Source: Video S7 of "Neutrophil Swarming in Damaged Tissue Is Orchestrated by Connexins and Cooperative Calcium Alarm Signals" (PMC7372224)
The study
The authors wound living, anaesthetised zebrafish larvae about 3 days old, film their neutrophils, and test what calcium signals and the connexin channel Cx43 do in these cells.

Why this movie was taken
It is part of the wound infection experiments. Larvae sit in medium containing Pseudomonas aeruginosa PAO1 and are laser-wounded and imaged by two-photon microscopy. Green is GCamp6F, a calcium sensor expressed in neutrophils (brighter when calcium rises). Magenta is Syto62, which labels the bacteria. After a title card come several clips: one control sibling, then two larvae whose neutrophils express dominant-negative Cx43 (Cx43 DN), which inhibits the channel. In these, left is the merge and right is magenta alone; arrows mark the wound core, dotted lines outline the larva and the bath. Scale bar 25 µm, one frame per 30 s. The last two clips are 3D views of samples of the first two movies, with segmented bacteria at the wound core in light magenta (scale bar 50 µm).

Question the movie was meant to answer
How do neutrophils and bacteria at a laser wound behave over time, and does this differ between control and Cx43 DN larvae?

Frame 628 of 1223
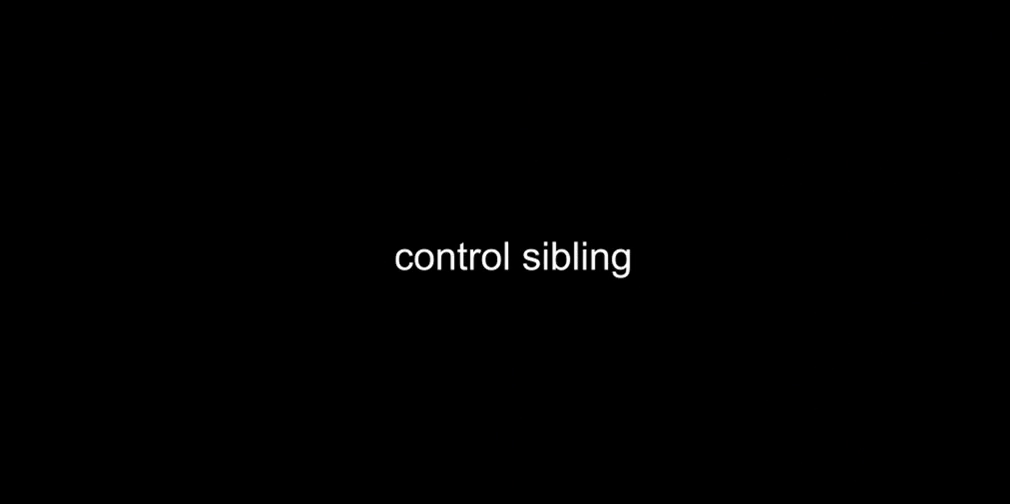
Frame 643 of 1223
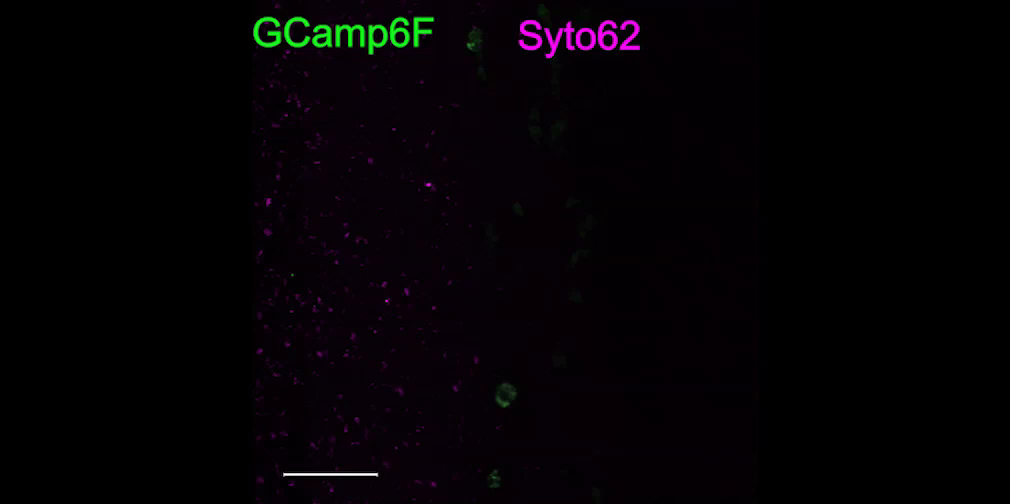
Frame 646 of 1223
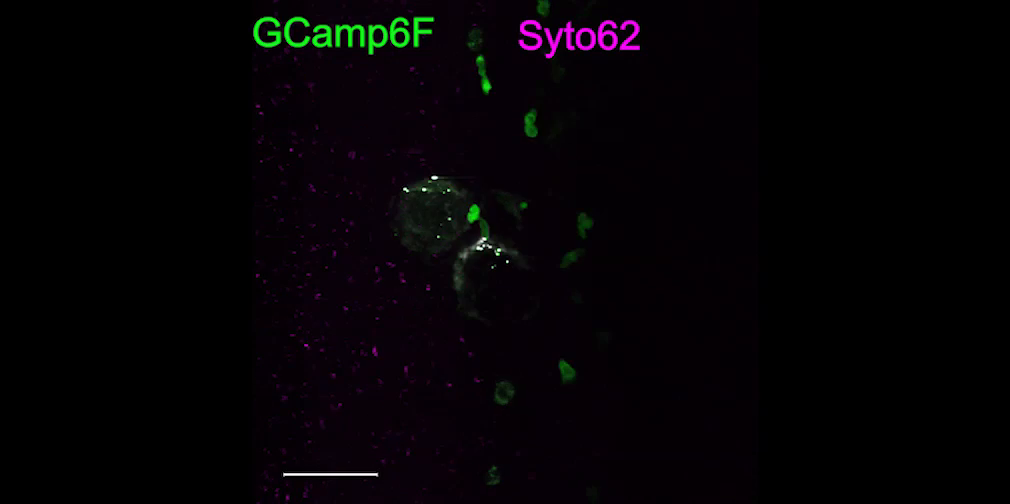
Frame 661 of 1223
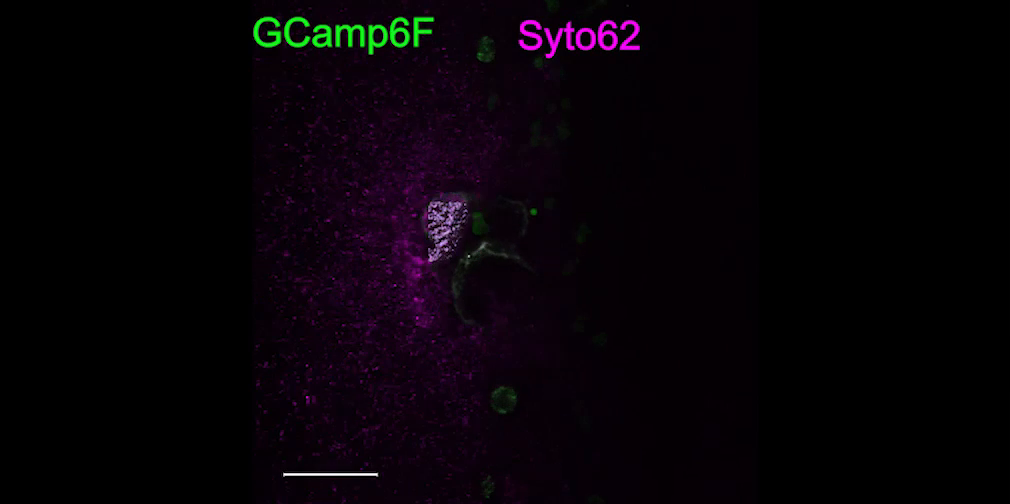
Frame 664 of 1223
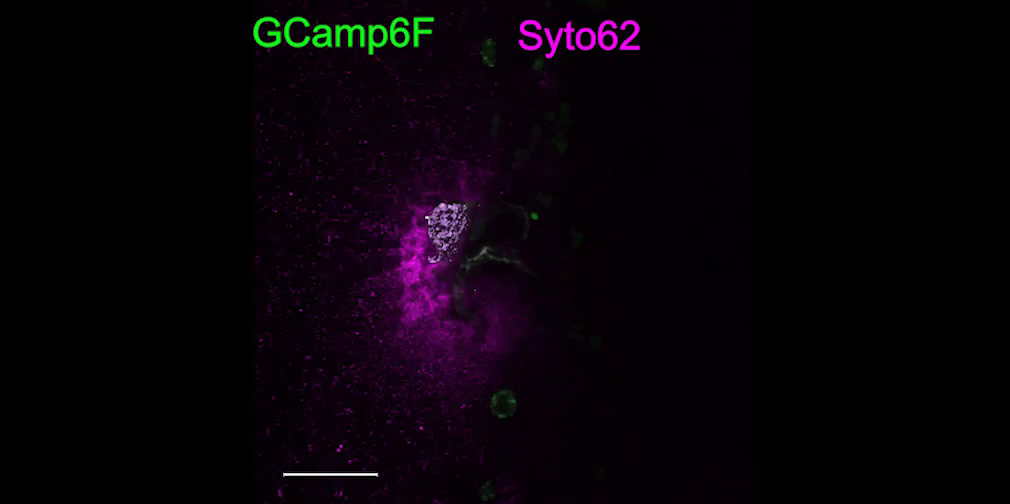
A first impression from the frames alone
A calcium-bright neutrophil at the wound rounds up and nearly disappears before the swarm forms: a possible pioneer death. One neutrophil inside the damage stays calcium-bright longer than cells along the body, then rounds, dims and almost vanishes. The first neutrophil reaches the core deposit afterwards, and the swarm later. In other swarming work, death of an early neutrophil can precede clustering. The first Cx43 DN larva has no neutrophil obviously inside its wound at the start, so a missing pioneer could partly explain its weak swarm. Against this, the second Cx43 DN larva has bright cells touching the damage and still builds no plug. Falling calcium or a move out of depth could also make the cell vanish.

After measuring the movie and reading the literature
One wound-edge neutrophil fades before the swarm
In one control fish larva, an immune cell caught at the edge of a laser wound glows with calcium for about two minutes and then fades to background before other cells gather, but a similar cell fades in a mutant larva that forms no plug and two other control wounds gather cells without one, so the fading does not explain the swarm.

A laser wound in a zebrafish larva first sends a brief calcium wave through nearby neutrophils, then draws them into a swarm. The first reader saw one neutrophil between two damage structures stay bright, round up and vanish before the swarm, and wondered whether it was a pioneer that died.

First the limits. Death cannot be tested here: the only neutrophil marker is the calcium sensor and there is no death dye. The link to swarming could be examined in a few larvae, and it came out against the idea.

The event itself is real, for 1 cell in 1 control larva. The listed frames are a mirrored 3D view of the larva seen earlier in 2D, so it is not two events. The cell is bright from 00:30 to 02:00, dims from 02:30 and is gone as a distinct body by 04:30-06:00; the first migrating neutrophil reaches the core at 07:30. Integrated green falls 34,833, 32,792, 16,099, 5,465, 164, 0 beside a body that stays steady, and other neutrophils are near rest by 01:00. Rounding is slight and brief.

The cell probably lay there before wounding (inference). Leakage after membrane damage, return to resting calcium, and being covered by the shifting core all remain open. I favour leakage at about 45%, because the paper's dying neutrophil loses GCaMP6F over 1-3 minutes. Against it, those cells swell, none is PI-positive in the first 20 minutes, and green here does not end below its pre-wound level.

In Video S7 an edge cell outlasts the wave and fades in 2 of 3 larvae, but only one of those two swarms: in the second Cx43 DN larva the signal falls from 45,796 at 01:00 to 4,558 at 15:00 and no plug forms. In 2 of 2 other control wounds I could read, a cluster forms with no bright trapped cell beforehand. In the PI clip, core cells stay bright while the cluster grows; one further clip is ambiguous. So few larvae weaken the link without disproving it. The paper finds first arrival unchanged in Cx43 DN larvae and weaker clustering across several, so no missing pioneer is needed.

The paper uses GCaMP loss as a sign of death, but Figure 7F skips this interval and Figure S7 holds survival curves only. Isles and colleagues already describe rounded zebrafish pioneers with intact membranes before swarming, and cite mouse work on early neutrophil death. This is a true but ordinary detail.

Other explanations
Return to resting calcium in a living cell, about 30%: for, resting signal is nearly black here (peak 8.8) and the DN2 edge cell declines slowly toward its neighbours; against, no resting outline is seen afterwards, though haze hides it.
Cell squeezed out of view or covered by the shifting core, about 20%: for, tissue contracts and the core moves over the spot; against, the signal falls smoothly in place in a volume rendering.
Display, bleaching or focus artefact, about 5%: against, the nearby body and the wound rims persist.
Swarm-initiating pioneer death (a role that would need the leakage reading to hold), about 4%: for, order of events in 1 larva only; against, DN2 and 2 of 2 readable control wounds.
Missing pioneer explains the weak Cx43 DN swarm: for, the first DN larva has no trapped bright cell; against, the second has one and builds no plug, first-neutrophil arrival time does not differ between cx43 DN and siblings (Fig 6F, 7 and 5 larvae, ns), and weaker clustering holds across larvae (Fig 7G-I).

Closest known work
Nearest: PMC8298094, Isles 2021 eLife (opened): zebrafish swarms centre on a rounded, still pioneer that later releases chromatin. Same: a compact cell before a swarm. Differs: pioneers exclude PI in 100% of initiation events and are not apoptotic, over tens of minutes at tailfin wounds. It cites mouse work (Ng 2011, Lammermann 2013, Uderhardt 2019; not opened) in which early neutrophil death or PI uptake precedes swarming.
PMC7372224 (opened, source): GCaMP loss marks neutrophil death; later (20-60 min) and ejected from a cluster.
PMC9038224, review (opened): swarms can form without dying neutrophils; lytic death may boost them.
Left as new: only that one edge cell's GCaMP signal ends within about 5 min of wounding, cause untested.

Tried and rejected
Dye entry in magenta: no discrete nuclear spot, only haze; not a valid death test. Separating loss of GCaMP from resting calcium by pre- and post-event levels: undecided. Global focus or bleaching: rejected with a nearby stable body. First crop of the mmc7 control missed the wound; redone, it shows a wound with no bright trapped cell, then clustering.

